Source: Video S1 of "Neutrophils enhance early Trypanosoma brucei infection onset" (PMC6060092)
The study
The authors let tsetse flies carrying Trypanosoma brucei bite mouse ears, and examine which innate immune cells come to the bitten skin and what role neutrophils play early in infection.

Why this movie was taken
To look directly at parasites and myeloid cells together in freshly prepared infected skin. Ear dermal sheets were separated from LysM-GFP mice 90 hours after bites of flies infected with T. b. brucei AnTat1.1E dsRed, and imaged ex vivo by confocal microscopy (40x oil objective). Green: GFP from the lysozyme M locus, intense in neutrophils and monocyte-derived dendritic cells, intermediate in monocytes. Red: dsRed-expressing trypanosomes. Blue: Hoechst 33342 (DNA stain). Single merged panel; 10 consecutive images cover about 8 min, so just under 1 min between frames (exact interval not stated). No scale bar or clock is visible in the frames supplied.

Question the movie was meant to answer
How do the trypanosomes and the GFP-positive cells behave and interact in the dermis, and are parasites taken up by these cells or not?

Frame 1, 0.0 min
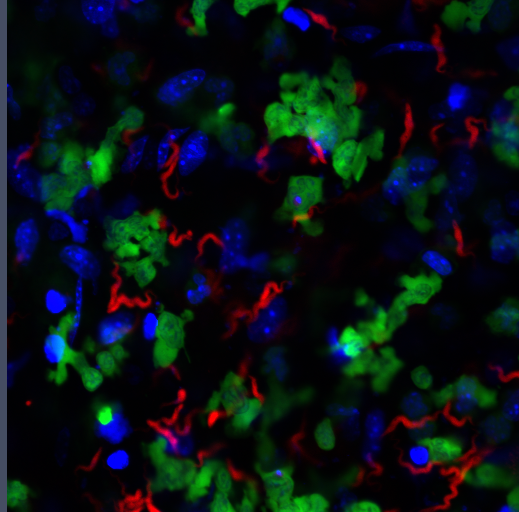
This is dermis at about four days after the bite, where tsetse-deposited trypanosomes share the tissue with recruited myeloid cells. *T. brucei* lives outside host cells, swimming by a flagellum attached along its body and shielded by a dense surface glycoprotein coat. Neutrophils and monocyte-derived cells normally enter damaged skin, crawl through the matrix and engulf microbes and debris. The movie tests whether these cells capture the parasites or merely share the space.

The infection is well established: many dsRed parasites, long and undulating as intact trypanosomes should be, lie between stromal nuclei, whose bright chromocentres are typical of mouse cells. LysM-GFP cells are abundant, many packed into clusters. Dark curved outlines inside several suggest folded or lobed nuclei, so many are probably neutrophils, though GFP alone cannot separate them from monocyte-derived cells. Compact, intensely Hoechst-stained nuclei probably belong to dying cells, from inflammation or dissection.

Most parasites lie beside or between GFP cells, with little sign of uptake. Two GFP cells, one below the large cluster and one in the lowest group, each hold a small round body positive for Hoechst and weakly for dsRed, possibly ingested parasite remains. An elongated parasite also overlaps the edge of the first. Overlap in depth could mimic either contact or internalisation, and a single frame cannot show whether the parasites are swimming.

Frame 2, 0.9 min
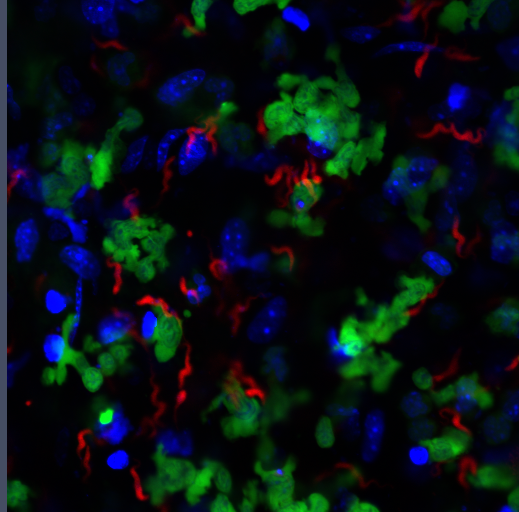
The trypanosomes are alive and moving: in under a minute nearly every one has changed position or posture, while the stromal nuclei stay put, so tissue drift cannot explain it. Their beating flagella probably drive them through fluid-filled spaces between cells and matrix. Most move too far between images to be followed, and their jagged outlines may partly reflect movement during scanning. A few have bent without leaving: one beside an elongated stromal nucleus on the right, away from GFP cells, and one whose thin end still meets the lower edge of the left GFP cluster. These are probably confined or anchored rather than swimming freely.

The GFP cells mostly hold their ground but reshape their edges. The cell beside a compact nucleus loses its fine process, and its side knob is replaced by a separate-looking GFP body, either pinched off or joined out of plane. A parasite now lies along this cell's margin.

The GFP cell with the upper inclusion has narrowed but keeps that body, favouring material held inside it, though a parasite origin remains unproven. The elongated parasite at its lower edge is gone, so that overlap was not stable capture. Several others now crowd its opposite side, with no clear engulfment.

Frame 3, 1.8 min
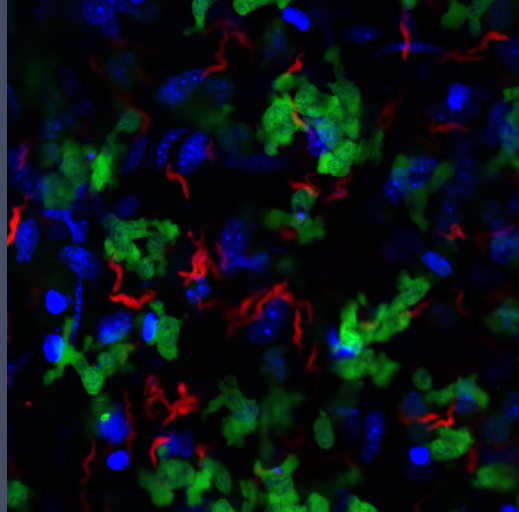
The trypanosomes keep slipping away from most myeloid cells. The parasite draped over the GFP cell beside the compact nucleus has gone, as have those overlapping the GFP cell below centre, and the crowd at the inclusion-bearing cell has thinned to a few. These contacts look like passing encounters of under a minute or two. One exception is a parasite at the lower edge of the left cluster, in much the same posture with its thin end against the GFP cells, so it may be anchored there. Other parasites bunch in GFP-poor space around stromal nuclei, probably where matrix gaps let them swim; one lies in a cleft within the large GFP cluster, apparently between cells.

The GFP cells remodel without engulfing parasites: the left cluster opens a gap, and the cell beside the compact nucleus keeps a small side process where the separate GFP body lay, favouring an out-of-plane connection over pinching off. It also raises a new stubby process on its opposite shoulder.

The original inclusion persists, now bordered by a dark space that could be a phagosome, though its dsRed signal is weak. A blurred dsRed body beside this cell could be a parasite fragment or one out of focus.

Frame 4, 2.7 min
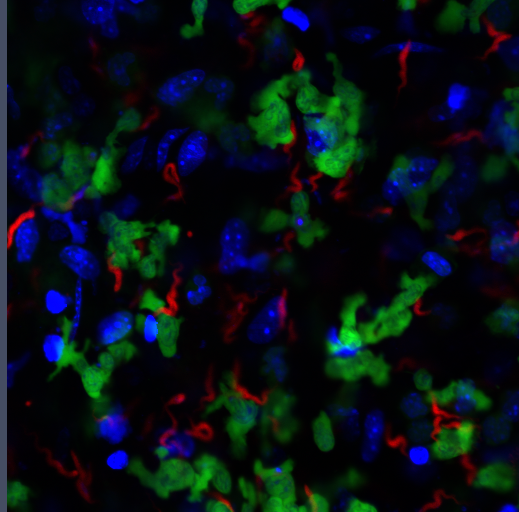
The trypanosomes keep redistributing through the dermis, and the myeloid cells still do not hold most of them. The tangle beside the central stromal nuclei has dispersed, while new parasites bend across the GFP cell below centre and against the one beside the compact nucleus. That cell's upper-shoulder process has grown into a broad GFP lobe, and the parasite's end lies between the lobe and the cell body. This could be the start of a grip, but chance passage is equally likely. Tight hairpins and coils elsewhere show how far the parasite body flexes, probably helping it turn in narrow matrix spaces.

The large cluster has opened along its cleft, and a parasite now lies at the cleft's lower mouth, supporting a position between cells rather than inside one. A parasite remains at the left cluster's lower edge, bent as it was a minute ago and slightly overlapping a GFP cell. It is probably the same one, so this contact has lasted well over a minute without engulfment.

The original inclusion persists and has shifted along with its cell, as internal material should. The blurred dsRed body beside it has given way to a slender form, making an out-of-focus parasite more likely than a fragment.

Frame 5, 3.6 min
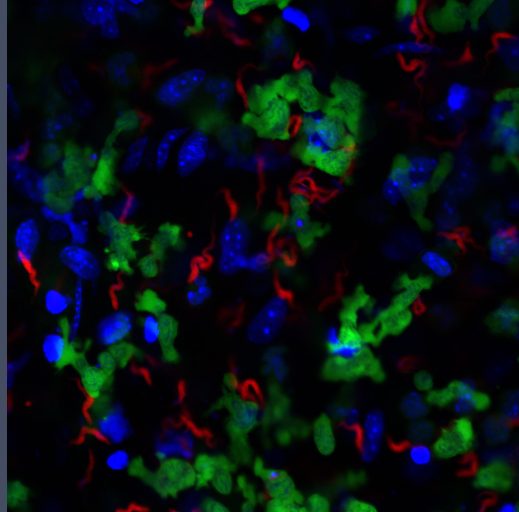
The trypanosomes break off another set of contacts. The parasite bent against the GFP cell beside the compact nucleus has left, so the possible grip did not hold; the GFP lobe beside it now looks continuous with the cell. The tangle between the lower-right GFP cells has also dispersed. Others now crowd the inclusion-bearing cell, lying along its outside as long, looped bodies. Flagellar motility probably makes them hard to hold; in cultured macrophages uptake of *T. brucei* is low and rises when antibody stays on its surface coat [PMC5125712].

The longest contact is at the left cluster, where a parasite still hangs below the lower edge with its thin end close to the GFP cells, nearly four minutes after one was first there. The left cluster has separated further, with fine protrusions and thin strands across the gap, and a small, intensely GFP-positive body has appeared at its lower edge. The large cluster has drawn together above its cleft, where a parasite is tightly looped. It may be briefly confined, but its outline still sits between cells.

Both Hoechst-positive inclusions persist, and the one in the lower GFP cell still carries weak dsRed. Two small dsRed dots outside GFP cells stay put, perhaps debris from dead parasites.

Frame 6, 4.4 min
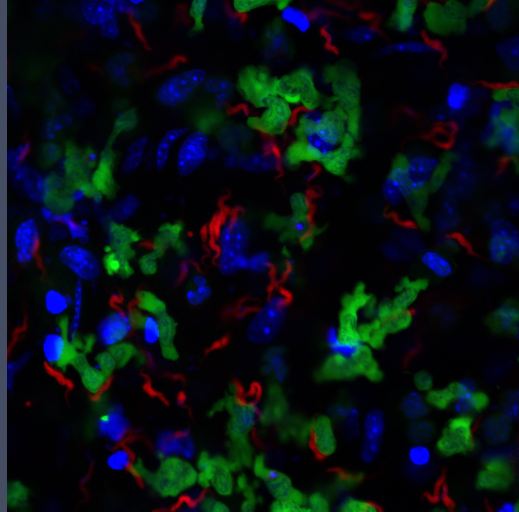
Most trypanosomes remain free in the dermis: the parasite looped in the large cluster's cleft has been replaced by an extended body spanning that gap, so any confinement was brief. The cluster's upper cells have also rearranged and drawn apart from their neighbours. The tangle above the inclusion-bearing cell has gone, leaving a parasite along its side and across its lower edge. Several parasites now seem to lie nearly parallel beside the central stromal nucleus, probably aligned by a shared matrix space, although one fast-moving parasite scanned repeatedly could look similar.

The long contact at the left cluster's lower edge has ended without uptake. A tightly bent parasite now lies just below, clear of the GFP cells, perhaps the same one released. The intensely GFP-positive body at that edge has enlarged. A hooked parasite remains at the top of the GFP cell below centre, through either real adhesion or replacement by another. It has not been engulfed.

Both inclusions persist. The lower one has kept its dsRed since the first image, which a passing parasite would not do, so it is probably internalised material, perhaps parasite remains, but its origin is unproven.

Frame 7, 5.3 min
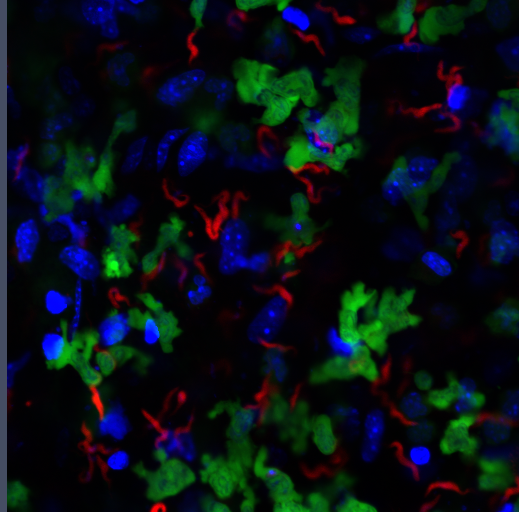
The trypanosomes still slip off the myeloid cells: the hooked parasite has left the GFP cell below centre, so that longer contact did not become capture. The inclusion-bearing cell has also lost the parasite along its side, while others cross just below it. A bent parasite stays in the gap below the left cluster, touching no GFP cell.

The GFP cells keep remodelling. The cell beside a compact nucleus has changed from a smooth band to a ruffled, spread shape. In the lower-right group, the chain of cells reaching away from a Hoechst-bright nucleus has shortened and spread, while the lower cell extends its margin the other way. In the lower-left group, a thin dsRed rim now curves around a GFP lobe, and a parasite points away from a neighbouring cell's tip; both suggest surface contact rather than uptake.

Two overlaps are ambiguous: a parasite over the nucleus in the large cluster, and a faint dsRed loop within a lower-right cell. Either could be internalised or simply lie above or below.

Both Hoechst-positive inclusions persist. Outside the GFP cells, a rounded dsRed knob now shows a thin tail. A similar form has occupied this spot since the start, so it is probably a parasite seen nearly end-on and held in place.

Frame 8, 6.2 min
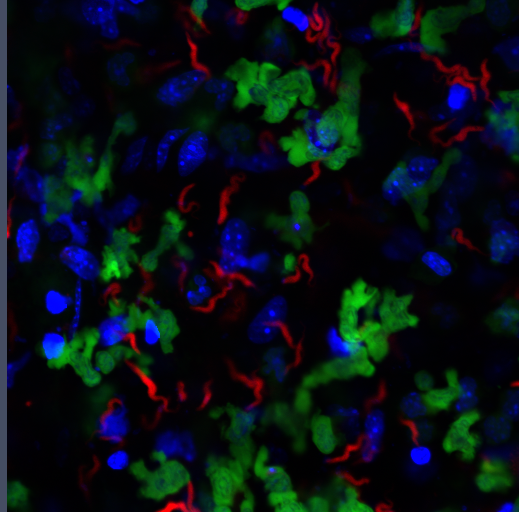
The trypanosomes have cleared up most of the last interval's ambiguous overlaps by leaving, so those were passing contacts or overlap in depth rather than uptake. The parasite over the nucleus in the large cluster is gone, leaving one at its lower edge, and the dsRed rim has gone from the lower-left lobe. The dsRed loop in the lower-right cell is gone too; a small curved streak now lies between two cells there.

The lower cell of that group now draws its spread body out into a long, curved arm. This probably shows actin-driven crawling, although the far end may join a blurred GFP cell already there. No parasite lies at its tip. Elsewhere a GFP lobe has risen beneath the parasite bent below the left cluster and now overlaps its end. This could be a cell reaching toward a parasite that stays within range, or both simply using the same gap.

The rounded dsRed knob has become a short, wavy form in the same place, making dead debris less likely and a living parasite, held there and turning, more likely. Both Hoechst-positive inclusions persist, unlike most parasite contacts.

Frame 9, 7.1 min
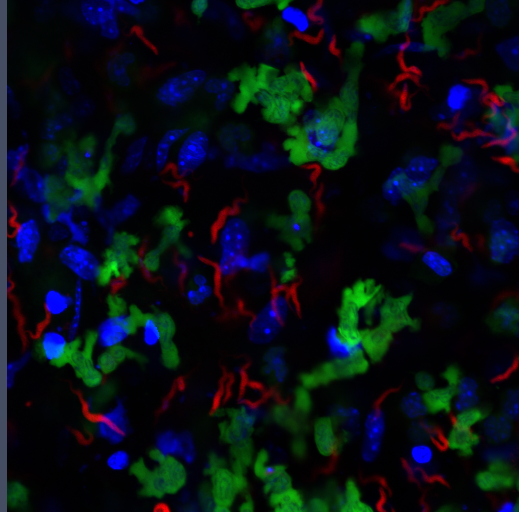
The myeloid cells keep reshaping while most trypanosomes swim on. The exception is below the left cluster, where a parasite is folded into the narrowing gap between an intensely GFP-positive cell edge above and the GFP lobe rising from below. Its body is outside both, so it may be pinned or only passing. The lobe could be responding to it, but its advance alone does not show pursuit.

In the lower-left group, the GFP cell beside a compact nucleus has changed from a broad, lobed body to a smooth, elongated one. Its dark internal contours stretch along the same axis, as if a deformable nucleus is being shaped with the cell body. The cell remains beside the compact nucleus, so this is reshaping more than migration.

The cell with the long arm shows a clearer gap from its right-hand neighbour, and its arm now ends more bluntly, making the blurred GFP beyond it more likely a different cell. The dsRed streak there has gone.

New contacts form elsewhere: parasites crowd the GFP cell at the far right, and another lies against a ruffled cell at lower right, with a little overlap. A parasite still lies below the large cluster, through lingering or replacement. None is clearly engulfed, while both Hoechst-positive inclusions persist.

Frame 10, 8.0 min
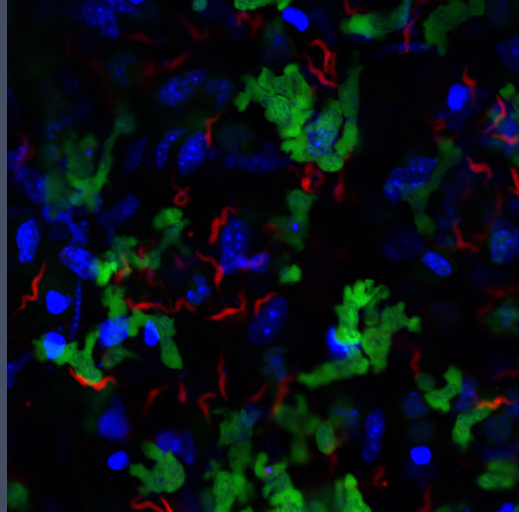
The trypanosomes stay motile, and none is clearly engulfed in this last interval. The closest candidate is at the left cluster: a parasite now crosses a GFP cell there, while the rising lobe below has filled much of the gap in which a parasite was folded. It keeps a long shape with a thin free end and no cleared space around it in the cell, so it probably lies over or under the cell, but early uptake is possible.

The tangle to the right of the large cluster has dispersed, and the crowd at the far-right GFP cell has thinned. Coiled forms replace the extended parasite below the large cluster, and others enter the gap at its top. Other close contacts are a parasite curved along the underside of a lower-left GFP cell and one across the end of the lower-right cell, now smooth and elongated. Either could be adhesion or passage.

Both inclusions persist. The original has lost about two thirds of its dsRed since the start, more than the immobile dsRed dots, while the lower one has kept its signal. Digested parasite or host nuclear debris could explain the first. Across eight minutes, most meetings are brief, a few parasites stay in place, and slower uptake remains possible.

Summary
About four days after the tsetse bite, live trypanosomes and LysM-GFP myeloid cells share the dermis but move in different ways. The parasites probably swim by flagellar beating through spaces between cells and matrix. From 0.0 to 8.0 min most changed position between images, while stromal nuclei stayed put. A few bent and turned without leaving, including one beside an elongated nucleus on the right throughout. Parasites massed beside the central stromal nucleus at 1.8 min, cleared by 2.7 min, and some were there again from 4.4 to 8.0 min.

The GFP cells, probably many of them neutrophils, moved more slowly, mostly reshaping in place, probably through actin. The left cluster opened and split between 1.8 and 4.4 min. The large cluster parted around its cleft by 4.4 min, and its cells had regrouped by 8.0 min. One lower-right cell drew out a long arm between 4.4 and 6.2 min.

Parasites repeatedly touched these cells, mostly for under a minute or two. The longest contact was at the left cluster's lower edge, where a parasite, probably the same one, was present from 0.0 to 3.6 min. Two small Hoechst- and dsRed-positive inclusions persisted, one travelling with its cell.

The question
The movie answers partly. It shows clearly that the trypanosomes are motile and largely extracellular, that GFP cells are active, and that their contacts are mostly brief. The parasite in the cleft at 1.8 min and the hooked one at 4.4 min were not retained, and by 6.2 min most overlaps seen at 5.3 min had gone. I saw no complete engulfment. A GFP lobe rose toward a parasite below the left cluster from 5.3 to 8.0 min, and a parasite overlapped a GFP cell there at 8.0 min, without clear capture.

The paper's companion movie (Video S2), after longer observation, gives a useful contrast: its trypanosomes barely move, and several GFP cells hold curled or rounded dsRed bodies inside them throughout. Ingested parasites are therefore recognisable by this imaging, and nothing comparable in size appears here. This fits motility protecting the parasites, but the two movies show different fields and S2 does not show when its parasites were taken up, so cause is not proven.

Uptake is not excluded here. The inclusions were already present at 0.0 min and their origin is unproven, and single optical planes cannot separate contact from internalisation. Most parasites cannot be tracked at this interval, and eight minutes of excised skin from one field could miss rare or slow uptake.

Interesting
1. GFP cells group around nuclei without clear GFP cytoplasm of their own, in the large cluster (a ring by 4.4–8.0 min) and at lower right. They may be swarming around damaged or dying cells rather than parasites. Confidence is low to moderate; test with a death dye, Ly6G staining and intravital z-stacks, comparing uninfected bites.

2. An intensely GFP-positive body beside a lower-left nucleus shrinks by 1.8 min, is absent at 2.7 min and nearly so at 3.6 min, returns small at 4.4 min and is gone from 5.3 min. Its return favours movement through the focal plane over steady clearance, though it could still be a neutrophil fragment. Confidence is low; test with z-stacks, a macrophage label and a pH-sensitive reporter.

3. Some parasites stay in one place while still moving: one beside the right-hand elongated nucleus and one seen mostly end-on near the lower left, both at every time point. Collagen or reticular fibres may hold them; electron microscopy of mouse ear skin 90 h after infection showed trypanosomes entangled in such fibres [PMC4956260]. Anchoring by one end, as a fish trypanosome does [PMC6759355], or replacement between images is also possible. Confidence is moderate for retention and low for its cause; test with collagen second-harmonic imaging, vessel labels and fast tracking.

